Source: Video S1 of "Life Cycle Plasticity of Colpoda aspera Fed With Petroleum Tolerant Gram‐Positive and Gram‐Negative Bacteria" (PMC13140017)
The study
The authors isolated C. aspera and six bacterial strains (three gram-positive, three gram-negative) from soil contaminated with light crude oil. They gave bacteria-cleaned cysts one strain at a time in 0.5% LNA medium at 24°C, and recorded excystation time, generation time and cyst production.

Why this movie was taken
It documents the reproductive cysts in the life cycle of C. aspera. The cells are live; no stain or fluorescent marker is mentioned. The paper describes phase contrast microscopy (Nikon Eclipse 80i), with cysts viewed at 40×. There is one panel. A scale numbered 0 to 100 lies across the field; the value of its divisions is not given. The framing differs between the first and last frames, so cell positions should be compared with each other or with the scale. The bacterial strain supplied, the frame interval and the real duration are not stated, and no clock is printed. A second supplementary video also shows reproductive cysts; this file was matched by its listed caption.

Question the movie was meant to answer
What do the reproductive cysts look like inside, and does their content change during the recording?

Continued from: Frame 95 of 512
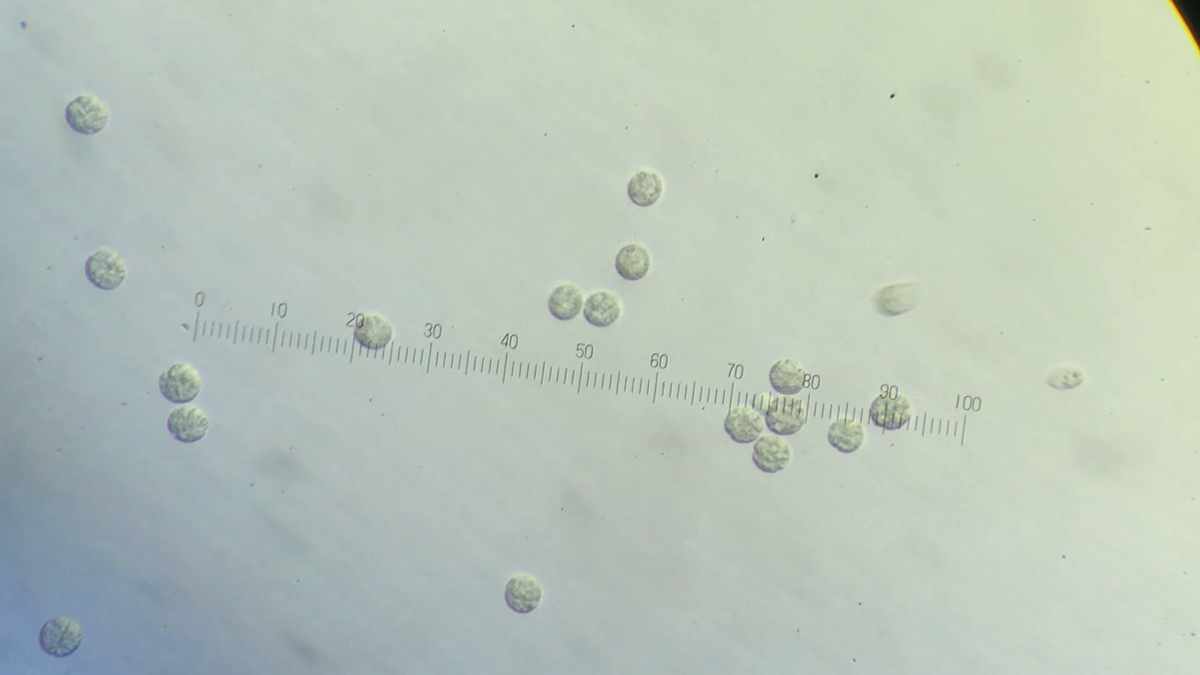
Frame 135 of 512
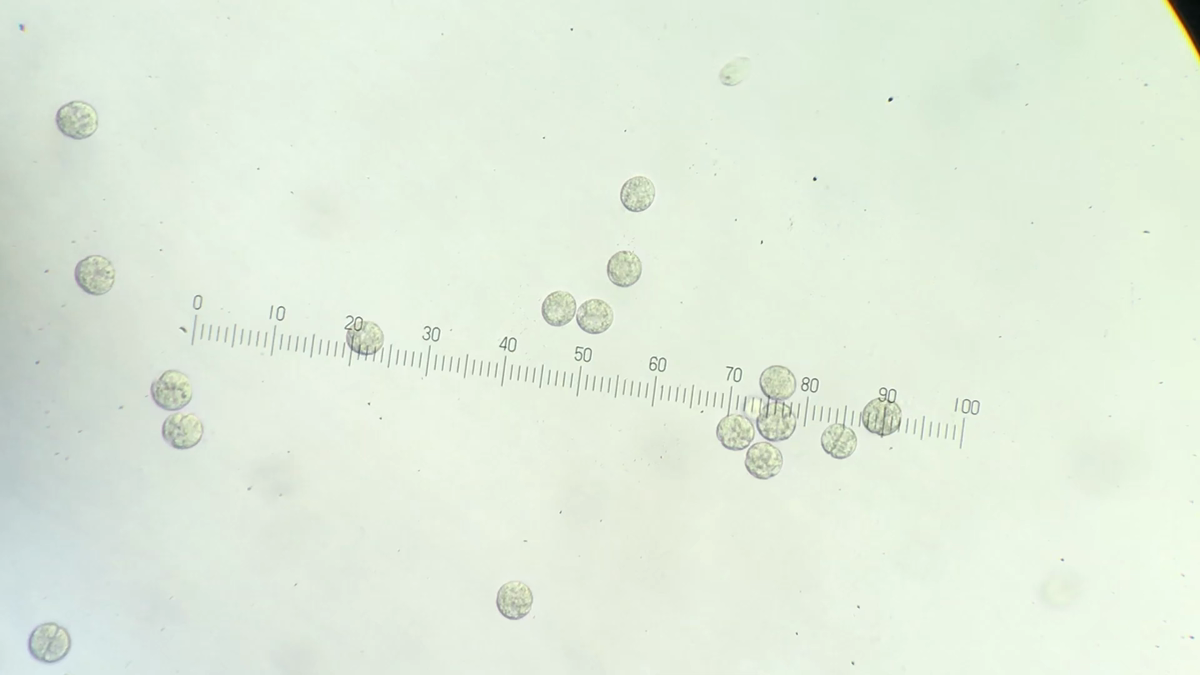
The two Colpoda swimmers part ways, while some encysted cells go on turning inside closed cysts. The granules in the member of the touching pair nearer the scale's 0 end turn by about a quarter turn, opposite to the slower rotation in the inner cyst beyond the 50–60 marks. The touching partner does not turn, and no swimmer is near, so the motion comes from within.

The smaller swimmer breaks out of its near-stall with a burst of about three cyst widths. It slows to roughly two per step, crosses the open water beyond the scale, then bends sharply away from the scale without touching anything. Its dark end trails throughout. That end may hold the contractile vacuole, which lies near the rear in other Colpoda (PMC13209594). The larger cell keeps swimming fast and leaves past the 100 end. A pale, blurred body later appears below that end, probably an out-of-focus swimmer, though its identity is unknown.

In the brighter, more even light, the lower-left cyst's line divides it into two clear lobes, and a short, faint second line meets it. Two daughters are therefore likely; four are possible, but changing focus and light prevent calling this new division.

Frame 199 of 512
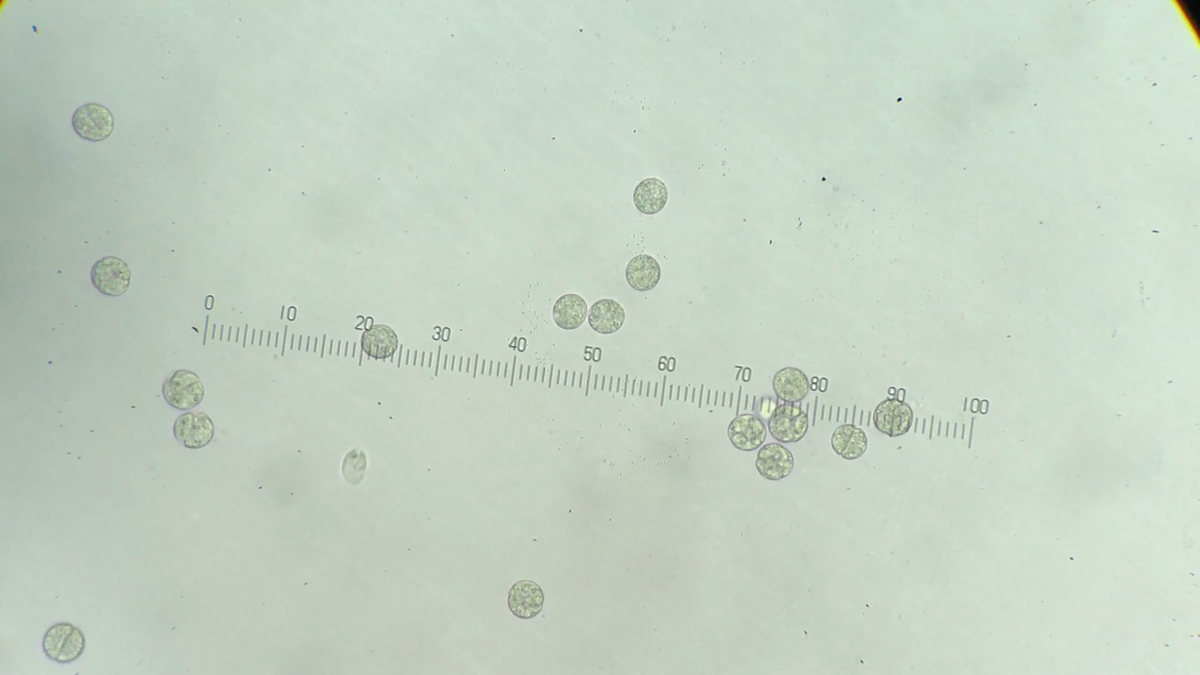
A swimming Colpoda nudges a cyst whose enclosed cell is already turning. The swimmer bends back toward the scale, slows from about four cyst widths per step to two, and slips through the narrow gap between the two cysts beyond the 50–60 marks. The cyst nearer the scale is pushed by up to a third of its width relative to its neighbours, then settles about a fifth of a width away. Contact or the water driven by the swimmer's cilia probably did this, so this cyst is not firmly attached. The swimmer then crosses the scale near the 30 mark into open water. The blurred body seen earlier sharpens into another swimmer and leaves through the lower edge.

The nudged cyst's granules turn by nearly half a turn, more than twice as fast after the push as before. One member of the touching pair turns about a third of a turn the opposite way, and its partner hardly at all. Neither shows a partition where it turns, so these are probably undivided cells rotating inside their walls.

All seventeen cysts stay closed. The stacked pair's upper cyst now shows oblique lines, which supports daughters inside, while the lower-left cyst shows one line. Because the focus was changed, daughters at different depths explain the altered lines best; new division is not shown.

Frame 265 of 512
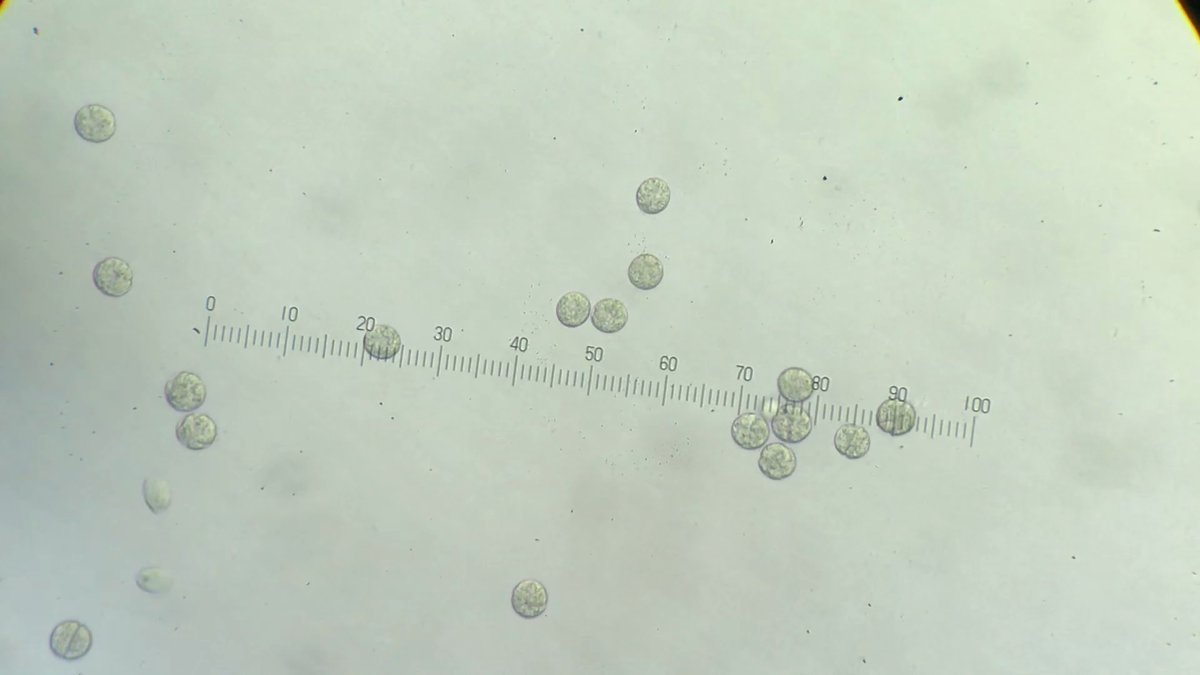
Encysted cells keep rotating, and daughters inside the stacked pair may be shifting too. The granules in the inner cyst beyond the 50–60 marks go through about three quarters of a turn at a steady pace; its outer neighbour and one member of the touching pair turn more slowly the opposite way. The touching partner and the cluster's lowest cyst do not turn, so focus and light are not the cause. In other ciliates an encysted cell also rotates actively within its wall before emerging (PMC8891572).

The stacked pair changes differently: the upper cyst's oblique lines give way to boundaries in other directions without a common rotation, while the lower-left cyst keeps its main line at nearly the same angle. This fits daughters rearranging, although different depths remain possible and no added division is clear.

The swimmer loops once near the lower edge, then heads toward the lower-left cyst. A second swimmer enters beside that cyst, nudging it slightly, and the two come close together; the first slows and swings round while the second continues toward the pair. The first swimmer's dark-spotted end trails throughout, even in the tight turn, which supports reading it as the rear. All seventeen cysts remain closed.

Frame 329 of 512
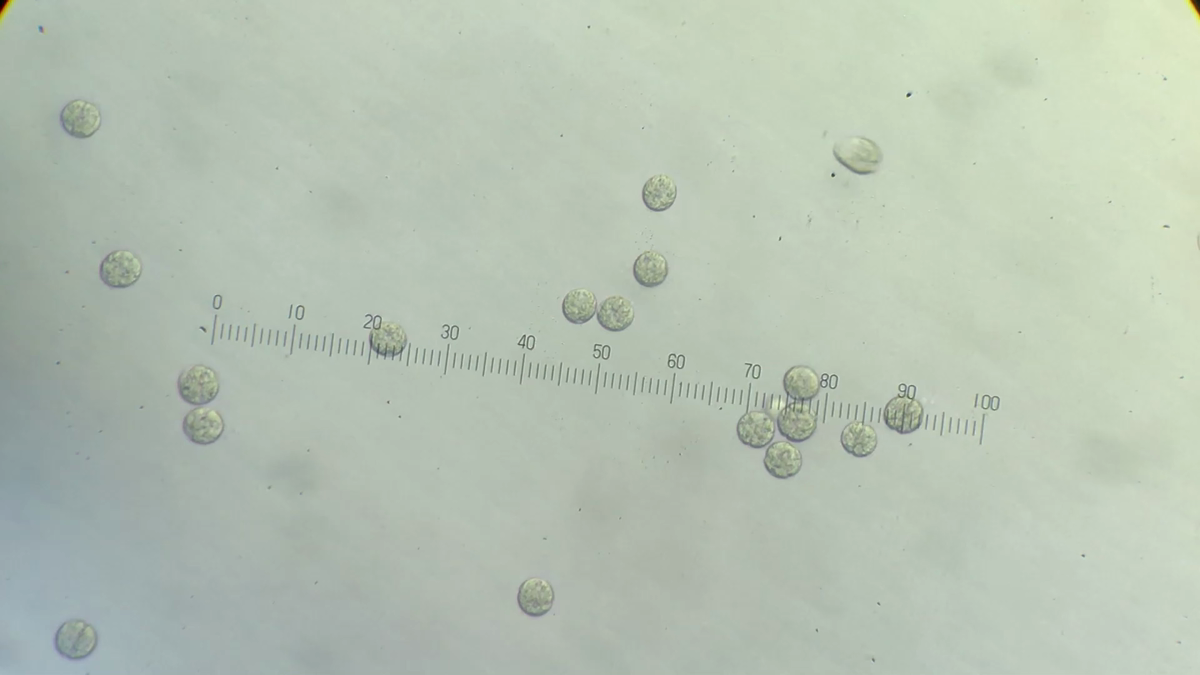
Passing Colpoda swimmers push several cysts, so these cysts lie loosely rather than glued down; in C. steinii, reproductive cysts lower cell-adhesion genes (PMC11237667). One swimmer comes up against the upper cyst of the stacked pair, which is displaced about a quarter of its width and takes the lower one along less far. A second moves beside the outer cyst beyond the scale's 0 end, which shifts by about half its width away from it and stays there. The first swimmer then works along the inner cyst of those two, which shifts slightly and rolls by about 65° before stopping.

That brief roll with a swimmer alongside differs from the turning elsewhere: the inner cyst beyond the 50–60 marks goes through about three quarters of a turn in place, and its outer neighbour and one of the touching pair turn the opposite way, with no swimmer beside them. These cells probably rotate inside their walls.

The upper stacked cyst's boundaries change before the nudge as well, while the lower-left and lowest cluster cysts keep theirs, so daughters may be rearranging there.

The swimmers near the 0 end leave. A larger cell, probably a grown feeder, enters past the 100 end and slows. All seventeen cysts stay closed.

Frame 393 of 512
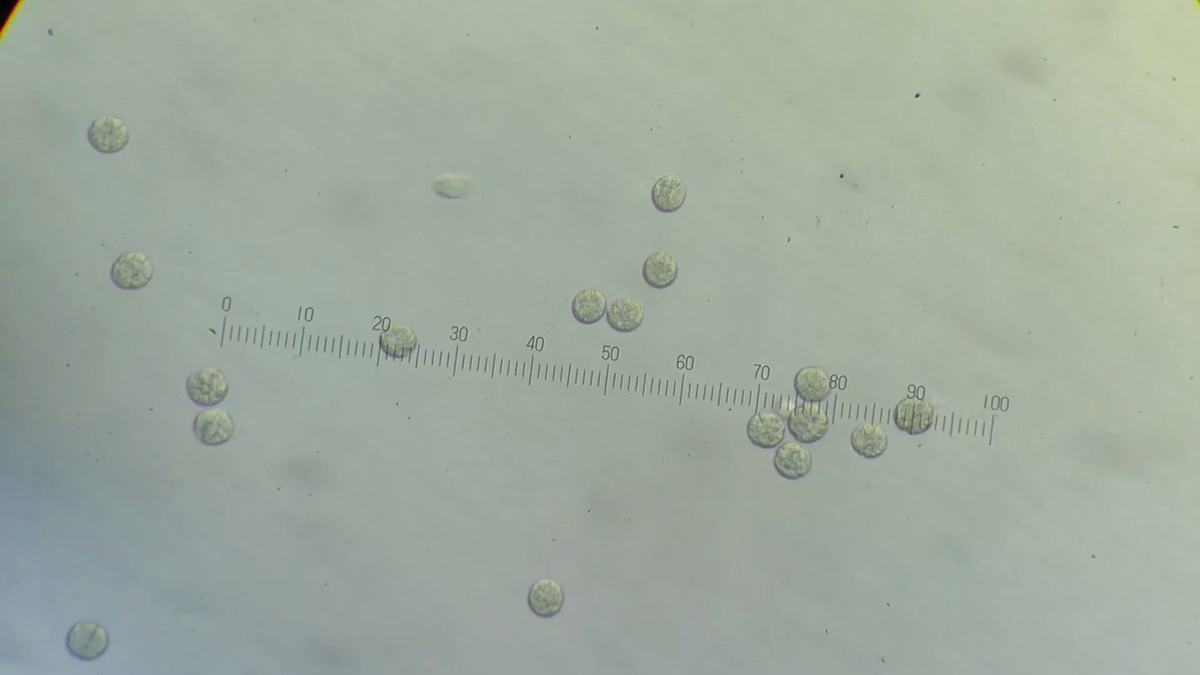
Swimming Colpoda again push a cyst, while all seventeen cysts stay closed. It is the outer of the two cysts beyond the scale's 0 end, the one moved before. It shifts slightly with a swimmer against its far side, then further around a second visit there, about half its width in total, which brings it back close to where it lay before the earlier push. It rolls by a few tens of degrees with the second push. It remains full and whole, so neither visitor looks like an emerging daughter; the visitors might be grazing bacteria near the wall, but feeding is not resolved.

The turning cells no longer keep one pace. The granules of the inner cyst beyond the 50–60 marks slow, stop and turn slightly backward, while the touching-pair member nearer the 0 end goes on turning steadily for about a third of a turn. A cell that can stop and reverse on its own probably changes its own ciliary beat.

The lower cyst of the stacked pair briefly shows lines meeting near its centre, then a different pattern, without shifting against its partner. That modestly favours daughters turning inside. The lower-left cyst keeps its oblique line. The large feeder leaves through the upper edge, and another swimmer now cruises along the scale's far side.

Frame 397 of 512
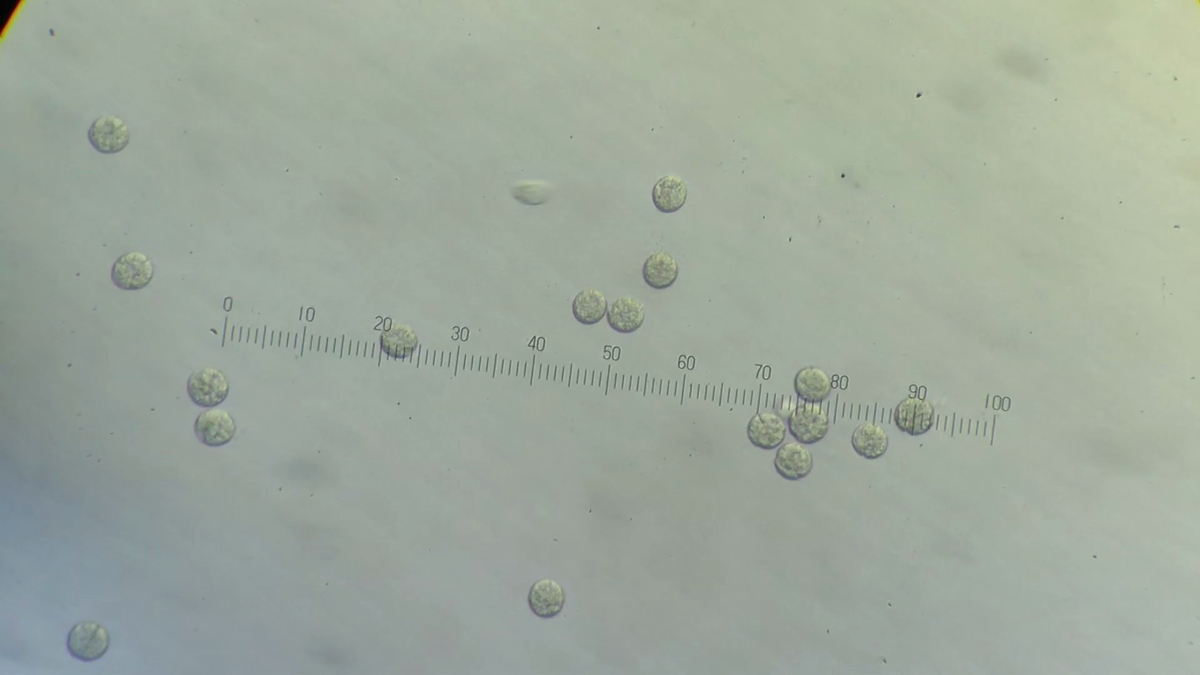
The swimming Colpoda on the far side of the scale is cruising while all seventeen cysts stay closed and in place. It covers about two cyst widths, roughly half a width per frame, on a nearly straight course parallel to the scale, with its body lying along its path. Such even travel suggests a steady ciliary beat, unlike the earlier slow-and-turn episodes, though the cilia are unresolved. It is heading toward the outer cyst beyond the 50–60 marks but has not reached it.

The stacked pair's internal patterns vary only slightly, no more than the flicker between frames. If the daughters are turning, that motion is too slow to show over so few frames, so this interval neither supports nor rules it out.

The cyst nearest the scale's 0 end, above the pair, keeps granular lobes around a smoother centre. This could be a gap where daughters meet or a nucleus in an undivided cell.

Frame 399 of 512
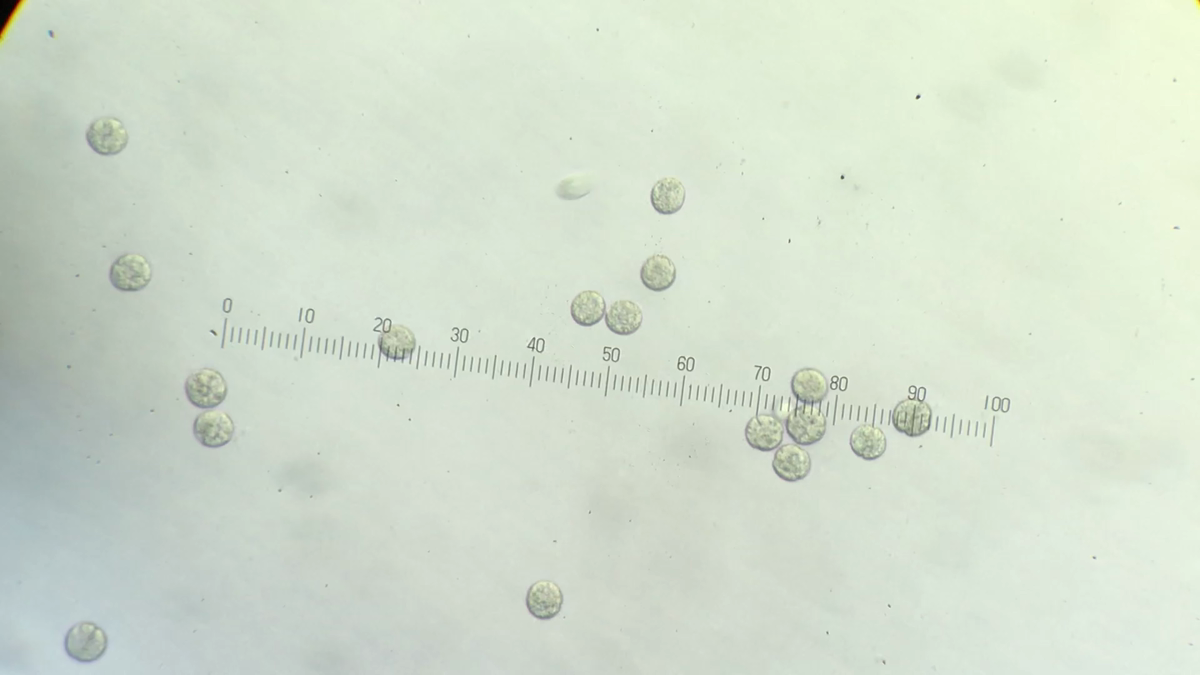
The Colpoda swimmer on the far side of the scale keeps an even pace toward the outer cyst beyond the 50–60 marks, covering about half a cyst width in each step and leaving roughly one and a half widths of open water between them. Its long axis tilts slightly away from the scale while its path bends little, so it is probably rolling or beginning to steer. Its cilia presumably keep beating steadily, since it shows no slowing as it nears the cyst.

All seventeen cysts stay closed, with only a slight shared drift. The two cysts beyond the 0 end, above the stacked pair, both keep a smoother centre ringed by granules. Colpoda has a rounded macronucleus, so either could be an undivided cell, but a gap where daughters meet would look similar. The upper cyst of the stacked pair looks more rosette-like as the light brightens, which does not establish that its daughters moved.

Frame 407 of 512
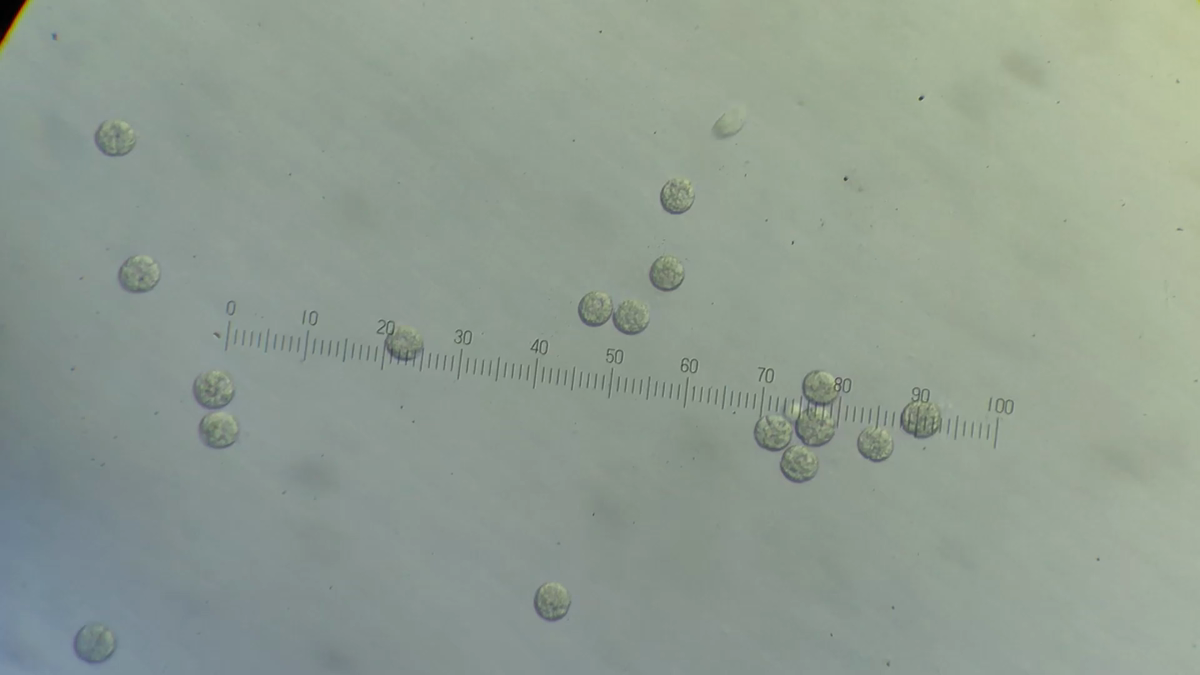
The Colpoda swimmer on the far side of the scale passes the outer cyst beyond the 50–60 marks without disturbing it. It mostly covers about half a cyst width per frame, clears the cyst by roughly a third of a width, then bends away from the scale and speeds up slightly. Its long axis swings onto the new heading, so the earlier tilt probably began this turn. Colpoda could steer this way through small differences in ciliary beat, without stopping or reversing.

The cyst keeps its place beside its neighbour. Earlier passes that displaced cysts therefore probably needed contact or a closer approach, although this cyst may also be held more firmly.

All seventeen cysts stay closed and drift together by a small amount. The outer cyst beyond the 0 end shows lines running toward its smoother centre, which modestly favours daughters meeting there over a nucleus. Strong dimming changes the contrast across the stacked pair, so their altered patterns do not show daughters moving.

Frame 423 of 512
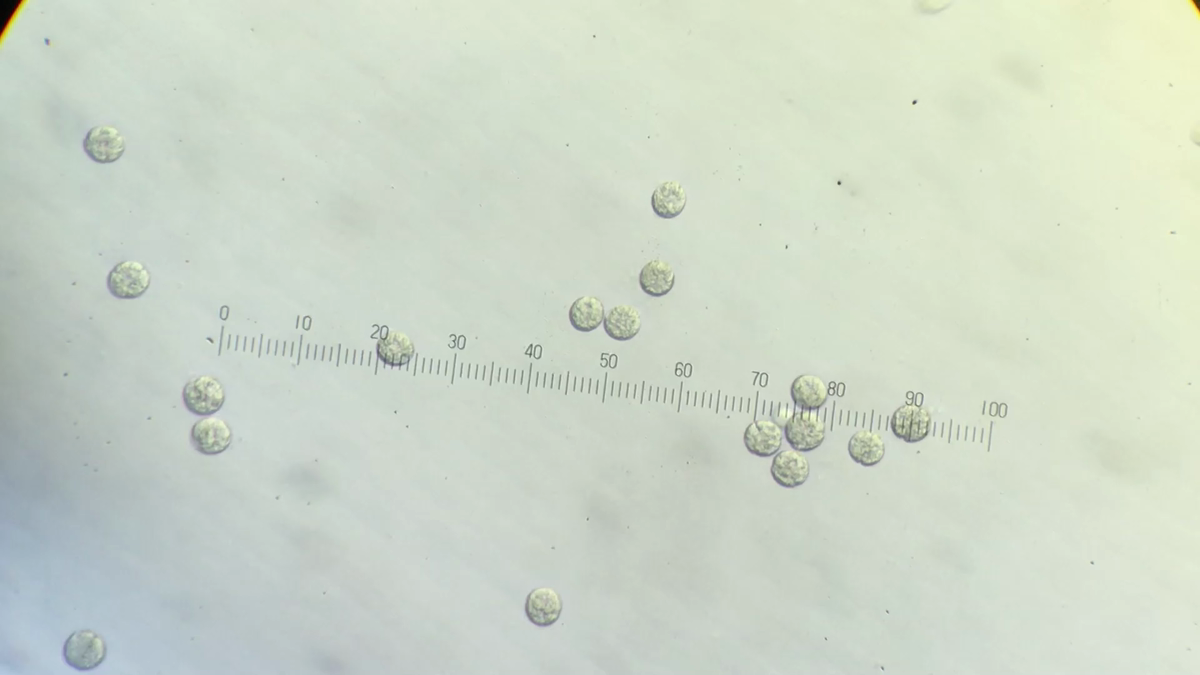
The Colpoda swimmer on the far side of the scale makes another slow-and-reorient turn, then leaves while all seventeen cysts stay closed. It first moves away from the scale at about half a cyst width per frame, slows and almost stalls. Its body swings from lying away from the scale to lying nearly along the upper edge, briefly looking notched. It then regains its former pace on the new heading and crosses that edge. No cyst lies near the turn, so contact is unlikely; the cell probably weakened or unbalanced its ciliary beat, then restored it. A pale sliver at the edge beyond the 100 end may be another swimmer arriving.

The lower cyst of the stacked pair keeps lobes separated by lines meeting near its centre, at about the same angle through dim and bright light. This supports real boundaries between daughters, but shows no clear turning here. The upper cyst brightens without a clear new partition.

